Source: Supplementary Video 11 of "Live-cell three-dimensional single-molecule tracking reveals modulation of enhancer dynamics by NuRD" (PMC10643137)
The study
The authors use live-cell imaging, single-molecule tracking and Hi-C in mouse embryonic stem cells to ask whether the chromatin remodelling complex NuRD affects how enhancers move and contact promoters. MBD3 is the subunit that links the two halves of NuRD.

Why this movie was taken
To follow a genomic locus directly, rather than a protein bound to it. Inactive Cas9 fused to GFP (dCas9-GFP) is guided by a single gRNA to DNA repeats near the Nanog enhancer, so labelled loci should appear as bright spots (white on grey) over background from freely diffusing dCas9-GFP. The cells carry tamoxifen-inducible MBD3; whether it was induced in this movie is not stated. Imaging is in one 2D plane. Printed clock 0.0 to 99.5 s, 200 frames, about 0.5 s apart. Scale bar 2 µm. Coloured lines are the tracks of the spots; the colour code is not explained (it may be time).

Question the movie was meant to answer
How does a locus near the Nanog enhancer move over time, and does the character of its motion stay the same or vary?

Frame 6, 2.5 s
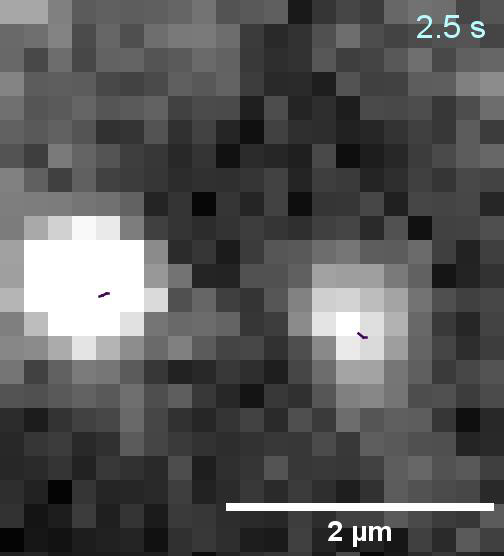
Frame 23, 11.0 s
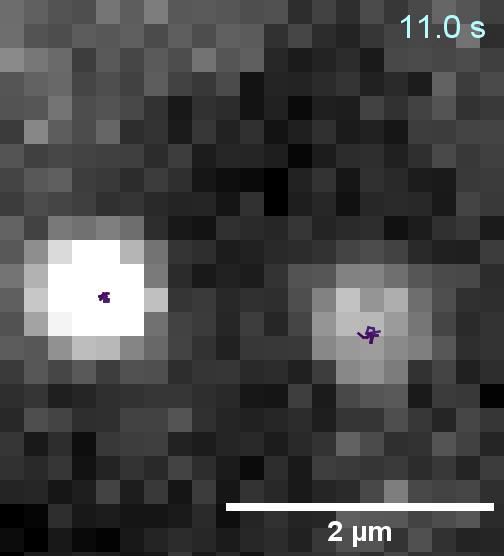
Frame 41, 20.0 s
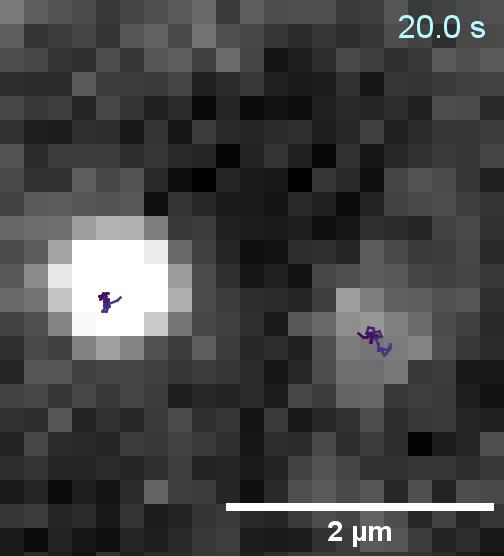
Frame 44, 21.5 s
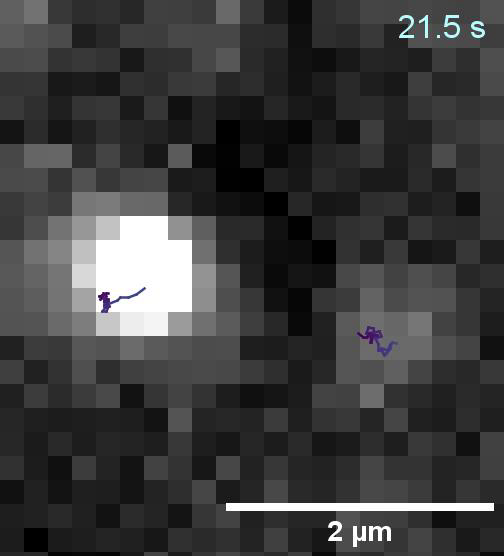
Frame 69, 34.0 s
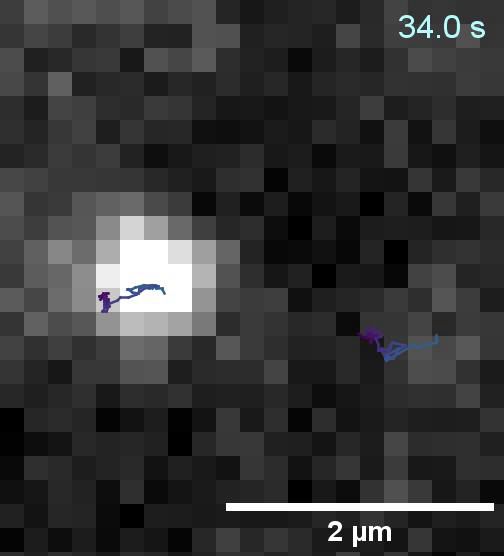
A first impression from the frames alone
A confined enhancer locus leaves its cage in one short, persistent run of about 0.4 µm. Seen: after about 18 s in a knot roughly 0.1 µm across, plus a small creep that the nucleus shared, the locus takes successive same-direction steps between 18.5 and 22 s. The whole dCas9-GFP signal moves with the track. Known: steps of a passive tethered polymer usually partly undo each other, so persistence is unexpected. The earlier measurements put the run beyond 99% of subdiffusive tracks simulated from this locus's own average, and found almost no movement of the rest of the nucleus. Inference: a constraint may have let go and allowed strained fibre to relax, or an active process (extrusion, transcription, remodelling) may have pulled the locus or a larger domain carrying it. This is the clearest candidate for a switch in the kind of motion, but it is one event in one track, picked out after viewing.

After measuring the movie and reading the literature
A tagged gene region makes one sudden run
In one cell, one labelled spot near the Nanog enhancer, after jiggling and creeping for 18 seconds, moved about 0.4 micrometres in a nearly straight line in 4 seconds, then slid more than halfway back and out again; the source paper already describes such bursts as a fast, directional state of enhancers.

In the one Nanog cell available, one of two labelled loci makes one straight run. After about 18 s of jiggling and slow creep, the spot goes from +13 to +369 nm in x in frames 38-46, and up by about 125 nm; seven steps cover 0.373 µm with straightness 0.98. Supplementary Video 9 is the same recording at full field and less clipped; tracked separately, it gives the same path (r above 0.99). The event is real, but that is one recording checked twice, not a repeat. In the only other cell, 0 of 2 Tbx3 loci ran straight.

It is not movement of the whole nucleus: nuclear haze shifted by less than 30 nm against 310 nm for the spot. Of 4,000 Gaussian tracks for each of three fits, none reached it. The event was chosen after viewing, no heavy-tailed null was run, and 34% of windows have an MSD slope above 1; what is special is slope and size together.

The story needs changing. A cage is not shown, since the earlier motion includes creep. The locus does not stay out: by frame 54 it is more than halfway back, by frame 68 out again. The weaker locus, 2 µm away, also moves out, back and out along x; correlation 0.53, above every circular shift. Against a shared regional stretch, y motion is not shared (-0.15), haze near the spots does not follow, and the weak locus is dim. The bright spot widens as it moves right, so movement in depth or an unresolved second source may contribute.

What is seen is a fast, persistent, partly reversed displacement. Its cause is untested: there is no DNA or lamina reference, no z, no perturbation. Nothing shows a motor or a released constraint.

The source paper already reports this kind of motion. It names a fast F2 state with high exponent and drift, 'movement in a defined direction', cites these videos, and plots a Nanog trajectory with longer F2 runs, one out and back. In its referee file a referee suspected cell movement, and the authors dropped 'directed' and conceded that the mechanism is unknown. Klf4 loci, the nearest other paper opened, show non-Gaussian steps but no separate fast state. Left as new are only the recoil and the shared x motion, in one cell. I did not open Extended Data Figs 5 and 6 or Fig. 3. The finding is real but ordinary for this paper.

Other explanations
1. Intermittent passive motion with heavy-tailed steps, so that Gaussian fractional Brownian motion is the wrong null. About 15%. For: non-Gaussian steps at Klf4 loci; post hoc choice. Against: straightness 0.98 over seven steps. Not tested by simulation.
2. Local rotation, tilt or z-movement seen as a lateral run. About 12%. For: width follows x (r = 0.82), the weak locus dims and shares x motion. Against: nuclear haze hardly moves; no shared y motion; the width also stays high late in the movie (1.75 px), so part of the width trend may be time. It could also be part of the best explanation.
3. Two unresolved sources with changing weights shifting the centroid. About 3%. For: broadening and a dim component from frame 42. Against: the main peak itself travels about two pixels; the dim part may be haze hidden by the spot before.
4. Stage or whole-nucleus drift, saturation, splicing or tracker error: below 1%.

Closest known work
Nearest: PMC10643137 (opened; source): same locus, same kind of run, classed as F2. What is left as new is only the recoil of this one event and the shared x motion of two loci, neither mentioned in the passages read and both from one cell.
PMC13039108 (opened, passages; Klf4 loci in mouse pluripotent cells): non-Gaussian steps, no statistical evidence for two mobility populations, a check for nuclear movement. Differs in finding no separate fast state.
PMC3471959 (opened, passages; beads in nuclei): caging and hopping under applied force, lost on ATP depletion; cites earlier large directed movements of gene loci. Differs as beads, not a locus.
PMC10022681 (only the abstract was returned): CRISPR tracking; locally confined motion within coherent nucleus-wide motion.
PMC9225503 (search abstract only): coherently moving chromatin regions, which would cover shared movement of two loci.
PMC2586563 (could not be opened).

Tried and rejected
Saturation and overlay artefact: rejected by tracking Video 9. Whole-nucleus drift: rejected by registration with an injected-shift control; the noisier a check version agrees for the whole nucleus but not cleanly for haze near the spots. A fragment left behind: a two-emitter fit finds a dim, slowly fading component from frame 42; whether it lay beneath the spot earlier is not resolvable. That Fig. 4a is this very track: does not match by eye. A first Video 9 tracking attempt ran out of memory and was redone. Literature searches for single-locus jumps found no closer open paper.

